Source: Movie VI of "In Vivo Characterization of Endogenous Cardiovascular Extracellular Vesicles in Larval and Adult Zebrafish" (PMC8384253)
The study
The authors use transgenic zebrafish in which chosen cell types carry a membrane-tethered fluorophore, and test whether this can be used to label, follow and extract extracellular vesicles made by those cells in the living animal.

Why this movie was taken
It applies the approach to heart muscle. The fish is most likely a live, anaesthetised, uninjured Tg(myl7:HRAS-mCherry) larva at 3 days post-fertilization. Cardiomyocyte membranes carry mCherry (red); nothing else is labelled. Imaging is probably single-plane light-sheet. The opening overview has dashed outlines and labels for the ventricle and atrium (white) and the pericardial wall (magenta); scale bar 50 µm. A later higher-magnification view has a 5 µm bar. Printed clock: 0.00 s in the first frame, 6.82 s in the last; it may restart between views, and many frames are repeats. The frame interval is not stated for this movie.

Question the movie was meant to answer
Is any cardiomyocyte-derived red signal visible in the pericardial space outside the heart, and if so, how does it behave over time?

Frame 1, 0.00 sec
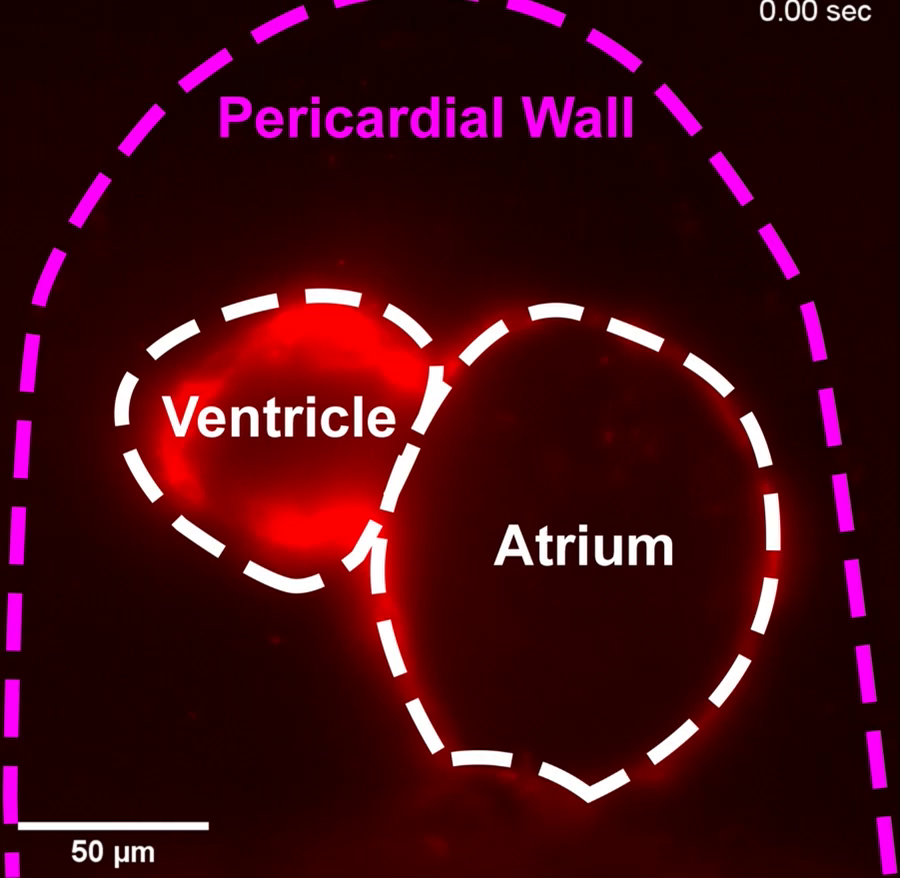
The larval heart has two chambers: a thin-walled atrium collects venous blood and passes it to a thicker-walled ventricle, which ejects it toward the gills and body. Both beat inside the fluid-filled pericardial cavity, so each contraction should also stir that fluid. The myl7 promoter restricts HRAS-mCherry to cardiomyocytes, where a lipid anchor holds it in the membrane. Any vesicle that buds off or is released from these cells can carry the label away, so the experiment asks whether mCherry appears in the pericardial fluid, detached from muscle, and how it moves.

At this instant the ventricle is probably at or near systole and the atrium full: ventricular muscle forms a thick, bright band drawn inside its outline around a small lumen, while the atrium is wide, about 100 µm across, with only a faint thin rim. One frame cannot confirm the phase, and the ventricle's brightness may also reflect more labelled membrane in the focal plane. Outside the heart, a few dim mCherry specks already lie in the pericardial space: two beneath the ventricle and at least three well clear of its upper surface, roughly 30–55 µm away toward the pericardial wall. They are candidate cardiomyocyte vesicles, but membrane debris or autofluorescent particles remain possible, and their blurred size does not reveal their true diameter.

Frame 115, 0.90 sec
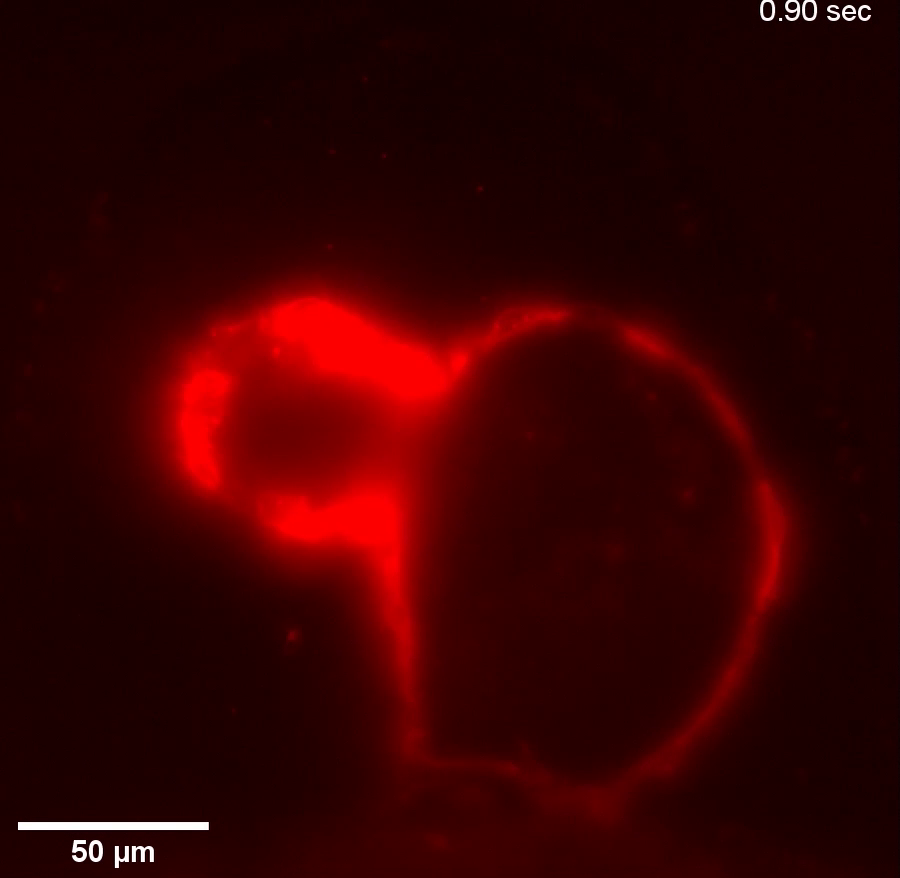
The heart is beating in a steady, sequential cycle of about 0.32 s (about 190 beats per minute if the clock is real time). Just before this frame, the atrium squeezes down over less than 0.1 s while the ventricle balloons into a thin-walled sphere. The muscle collar at the atrioventricular canal then narrows as the atrium begins to refill. Next the ventricle shrinks and its wall thickens, reaching its smallest lumen with the atrium full. This confirms the earlier reading of ventricular systole. The atrium-to-ventricle delay probably reflects slow conduction through the canal, and its narrowing may limit backflow, though the endocardial valve is unlabelled.

mCherry specks still lie in the pericardial space, at least four above the ventricle and two below it, and each beat carries them along. Those above are displaced about 5–11 µm toward the atrial side while the ventricle is fuller, and return to within about 2 µm of the same places each time it is contracted. Faint flecks along the pericardial wall stay fixed meanwhile, so the fish is not moving. Dim specks also change position inside the atrial lumen; whether these are label in the blood or light from blood cells is unknown. No budding from muscle is visible.

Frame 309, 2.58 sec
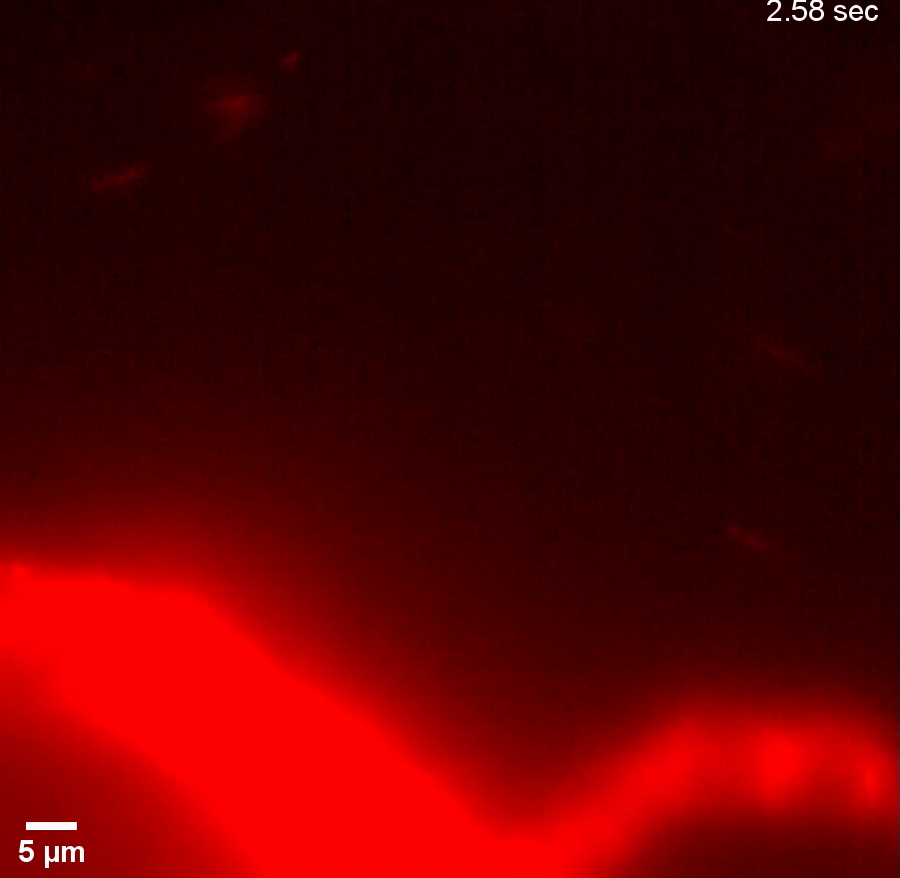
The pericardial fluid sloshes back and forth with each beat and carries mCherry particles with it. The view is now enlarged on the outer surface at the junction between ventricle and atrium, and the authors' arrows mark five particles there as myl7-mCherry vesicles, two of them close to the ventricle. As the atrium contracts and the ventricle fills, as it is starting to do here, particles sweep toward the atrium at roughly 0.3–0.4 mm/s (if the clock is real time), so several smear into streaks about 5 µm long. As the ventricle empties and the atrium refills, they drift back, slowing about tenfold. Fluid is probably displaced by the swelling chamber into the space the other vacates.

One particle far above the ventricle swings about 9–10 µm, yet ends each beat within about 1 µm of its start, and it has done so over about four beats, with a dimmer companion alongside. Such reversible motion suggests passive transport, though a loose tether is possible. Others leave the focal plane. No detachment from the ventricular surface is seen, and the arrows are the authors' identification, so a vesicle identity remains unproven.

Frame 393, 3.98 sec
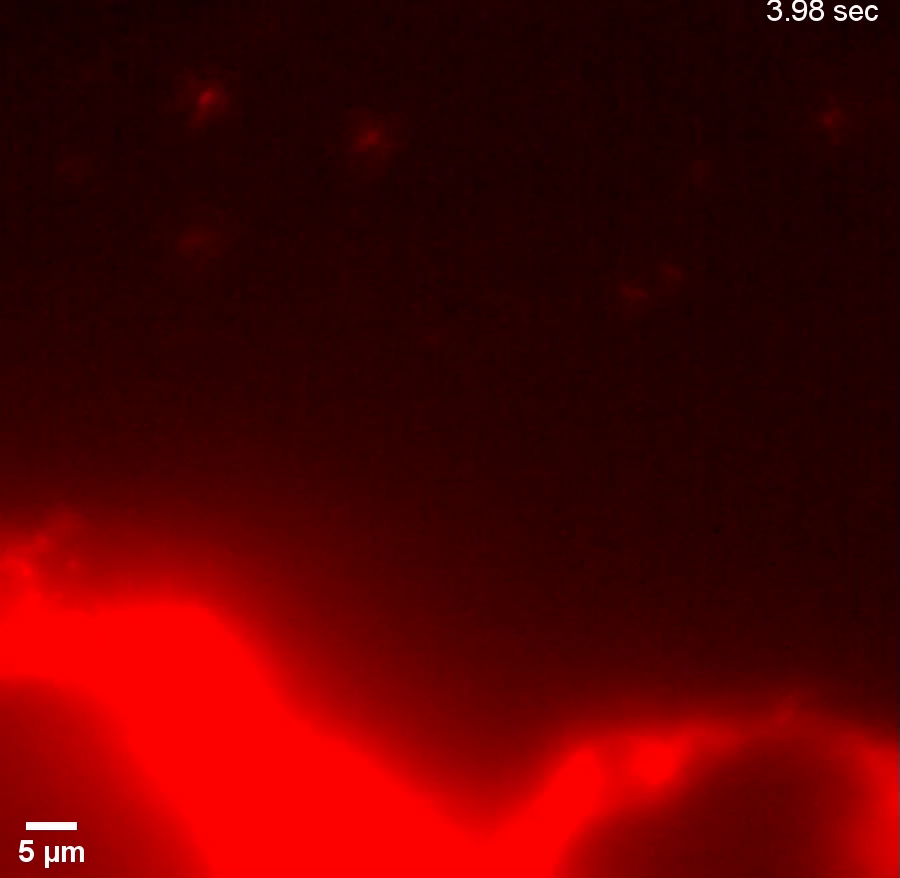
The ventricle carries a lacy cluster of labelled membrane on its outer surface. It projects roughly 5-10 µm into the pericardial space beside the muscle wall, and includes small knobs and a loop around a dark interior. It vanishes as the ventricle contracts and returns at nearly the same spot one beat (about 0.32 s) later, so it is attached and moves in and out of the imaged plane. The simplest reading is ventricular wall cut at a glancing angle: elsewhere in this study, labelled cardiomyocyte membranes form similar loops within the wall, and cardiomyocytes bulge outward as knobs. Protrusions, adherent vesicles or epicardial cells that took up label could look similar. None detaches here.

The mCherry particles keep a common pattern: at each of the last three fillings, at least four return to within about 1–3.5 µm of their previous places. They do not all follow the flow equally. As the atrium refills, several drift toward the ventricle by 6-11 µm in about 0.06 s. Two outer ones shift only about 2-6 µm over the whole beat and nearly return, probably because they sit in slower fluid near the pericardial wall or are loosely held. Particle number varies with beat phase, so it gives no evidence of new release.

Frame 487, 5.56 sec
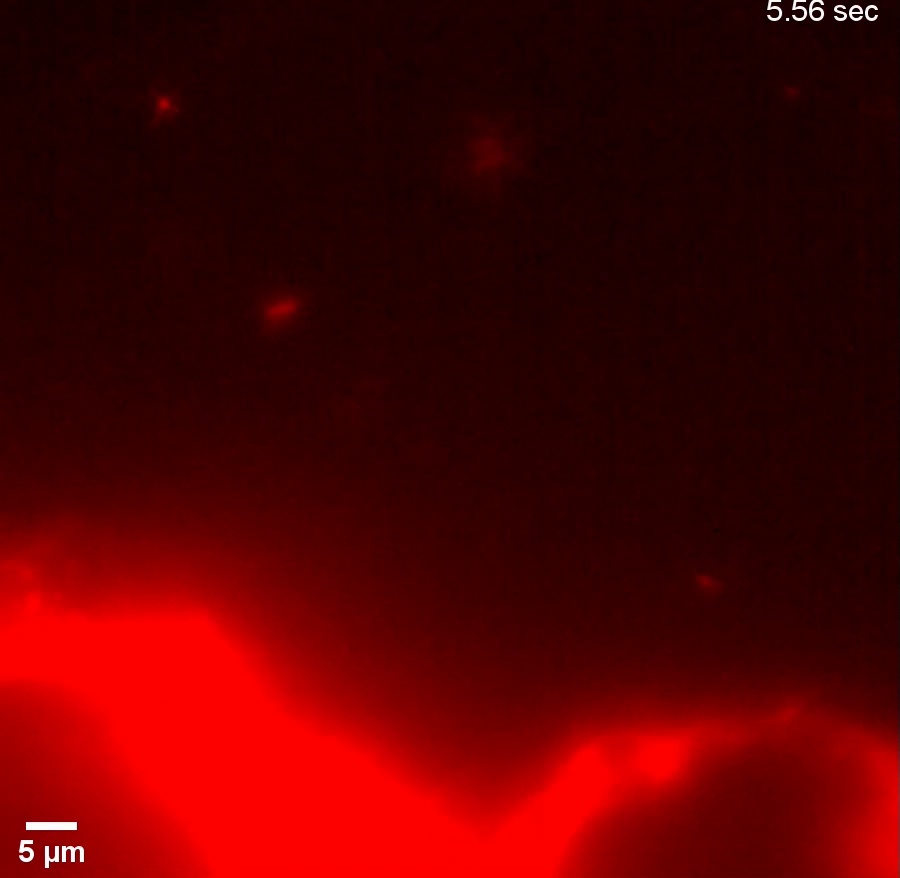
The heart keeps an almost exact rhythm while the particles around it slowly redistribute. About five beats later, the ventricle and atrium return to nearly the same shape, and a small knob on the atrial surface sits within about 1 µm of its old place, as expected for attached membrane. The particles do not return so exactly. Compared each time the ventricle is contracted, one near the heart steps about 2.5 µm per beat toward the ventricular side, while two outer ones shift by less than 1 µm per beat in the same direction. Each stroke is therefore not perfectly reversed. The beating probably drives a slow net circulation, faster close to the heart, although movement through the imaged plane also changes which particles are seen.

The back-and-forth swing is graded too. Near the heart, particles jump about 30 µm toward the atrium as the ventricle fills. One outer particle above the ventricle swings about 7 µm, then returns and pauses while the ventricle is contracted. The outermost one moves only 3–4 µm, supporting slower flow or loose holding there.

The lacy cluster persists. At full filling it joins the stretched ventricular wall, which favours muscle wall over free blebs. No detachment is visible.

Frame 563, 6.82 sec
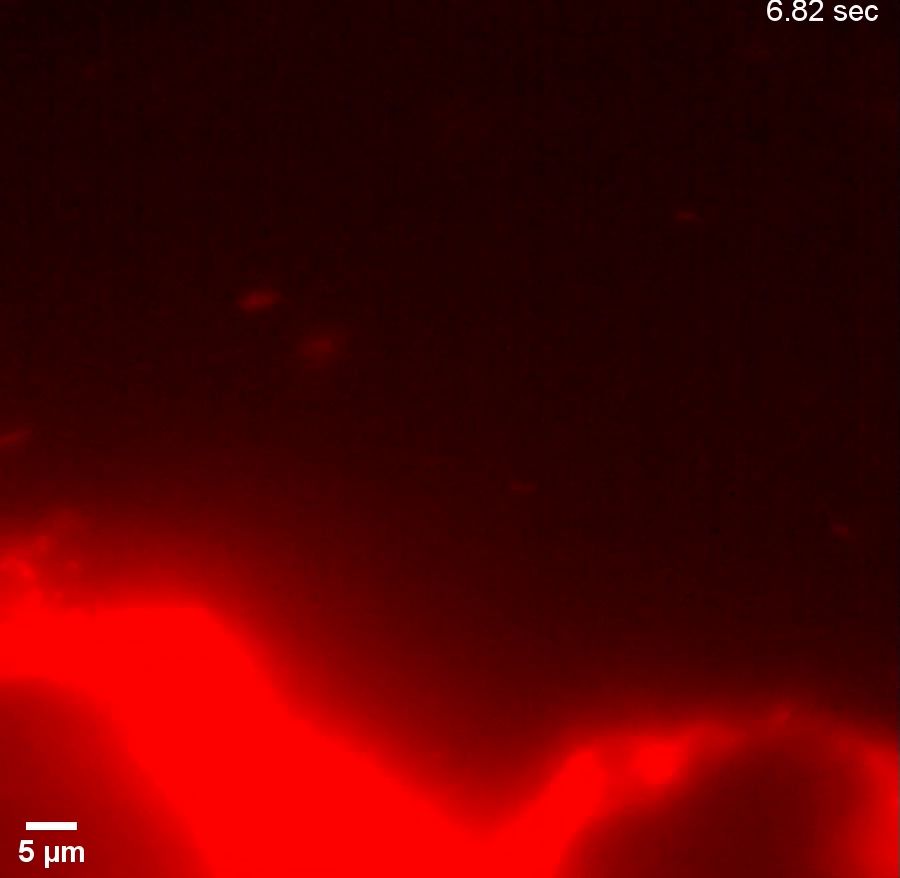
The pericardial fluid has undergone about four more strokes, while the heart repeats its shape almost exactly. Over the last beat (about 0.32 s), two mCherry particles close above the ventricle travel together. They drift back toward the ventricular side as it empties, slow sharply while it stays contracted, then jump about 30 µm toward the atrium as it refills, at roughly 0.8 mm/s (if the clock is real time). One beat later they are within about 1–2 µm of where they started. A swing about four times that of the outer particle argues against a short tether and favours passive transport.

The same pair can be followed through the last four beats at matching phase, and it creeps about 1–2.5 µm per beat toward the ventricular side. The slow net drift therefore continues, while the heart surface does not shift.

The lacy cluster leaves view during contraction, returns, arches over the filled ventricle, then regains nearly the same knobs, behaving like elastic, attached membrane. Labelled particles do move freely outside heart muscle, but no release is visible, so their vesicle identity and cardiomyocyte origin are inferred from the label.

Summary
The atrium fills, then contracts to fill the ventricle, which thickens its wall as it ejects blood. The two chambers alternate about every 0.32 s (roughly 190 beats per minute if the clock is real time), equally in both views. In the overview (0.00-0.90 s), HRAS-mCherry marks both chambers' muscle, and small labelled specks lie apart from it in the pericardial space, returning to nearly the same places each beat.

In the enlarged view, beating drives these particles back and forth. They sweep toward the atrium as the ventricle fills, at about 0.3-0.4 mm/s for some at 2.58 s and roughly 0.8 mm/s near the heart by 6.82 s, then drift back more slowly as it empties. Most of each excursion is reversed. At matching beat phase, however, a particle near the heart creeps about 2.5 µm per beat toward the ventricular side and outer ones less than 1 µm, while the heart surface repeats almost exactly. A lacy membrane cluster stays attached to the ventricle throughout.

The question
Partly answered. Discrete mCherry signal is visible outside the heart, faintly at 0.00 s, more clearly at 0.90 s, and best at 3.98, 5.56 and 6.82 s; the authors' arrows mark five such particles as vesicles at 1.28 s. Particles oscillate with the heartbeat, by about 30 µm close to the heart, 6-10 µm farther out and 2-4 µm for the outermost. Several can be followed for many beats and drift steadily, so at least some are almost certainly free and carried by fluid.

The movie does not prove that they are extracellular vesicles. Blur hides their true size, no release is seen, and no unlabelled sibling is shown to exclude autofluorescence. Cardiomyocyte origin rests on myl7 specificity. Particle number changes with beat phase and focal plane, so a release rate cannot be measured.

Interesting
1. The ventricle carries a lacy cluster of knobs that deforms and recovers each beat (3.98, 6.82 s), keeping its form for many beats without shedding anything visible. It is most simply ventricular muscle cut obliquely, since cardiomyocyte membranes elsewhere in this study show similar loops and outward knobs. Protrusions that shed vesicles, or epicardial cells holding captured label, remain possible: epicardial progenitors reach the heart around 3 days, some as floating clusters (PMC4048602). An epicardial reporter (tcf21 or wt1b) with fast volumetric imaging over minutes could separate these and catch shedding.

2. Dim patches along the pericardial wall in the overview stay fixed while the free particles move, so they belong to tissue. They might be vesicles captured by the lining, or simply autofluorescent skin or pigment. Other dim specks move inside the atrial lumen and could be label in blood or blood-cell light. My confidence is low for both. Unlabelled siblings and a pericardial-lining marker would test this.

3. Outer particles swing less and drift less than inner ones, all toward the ventricular side. The beating probably drives a slow net circulation that is weakest near the wall and could mix vesicles and bring them to the lining. I am confident of the motion difference, less so of its cause. Another movie of this study shows injected 50 nm particles in the pericardial space. Tracking such beads in 3D alongside the labelled particles, before and after reversibly stopping the heart, would distinguish flow from tethering.

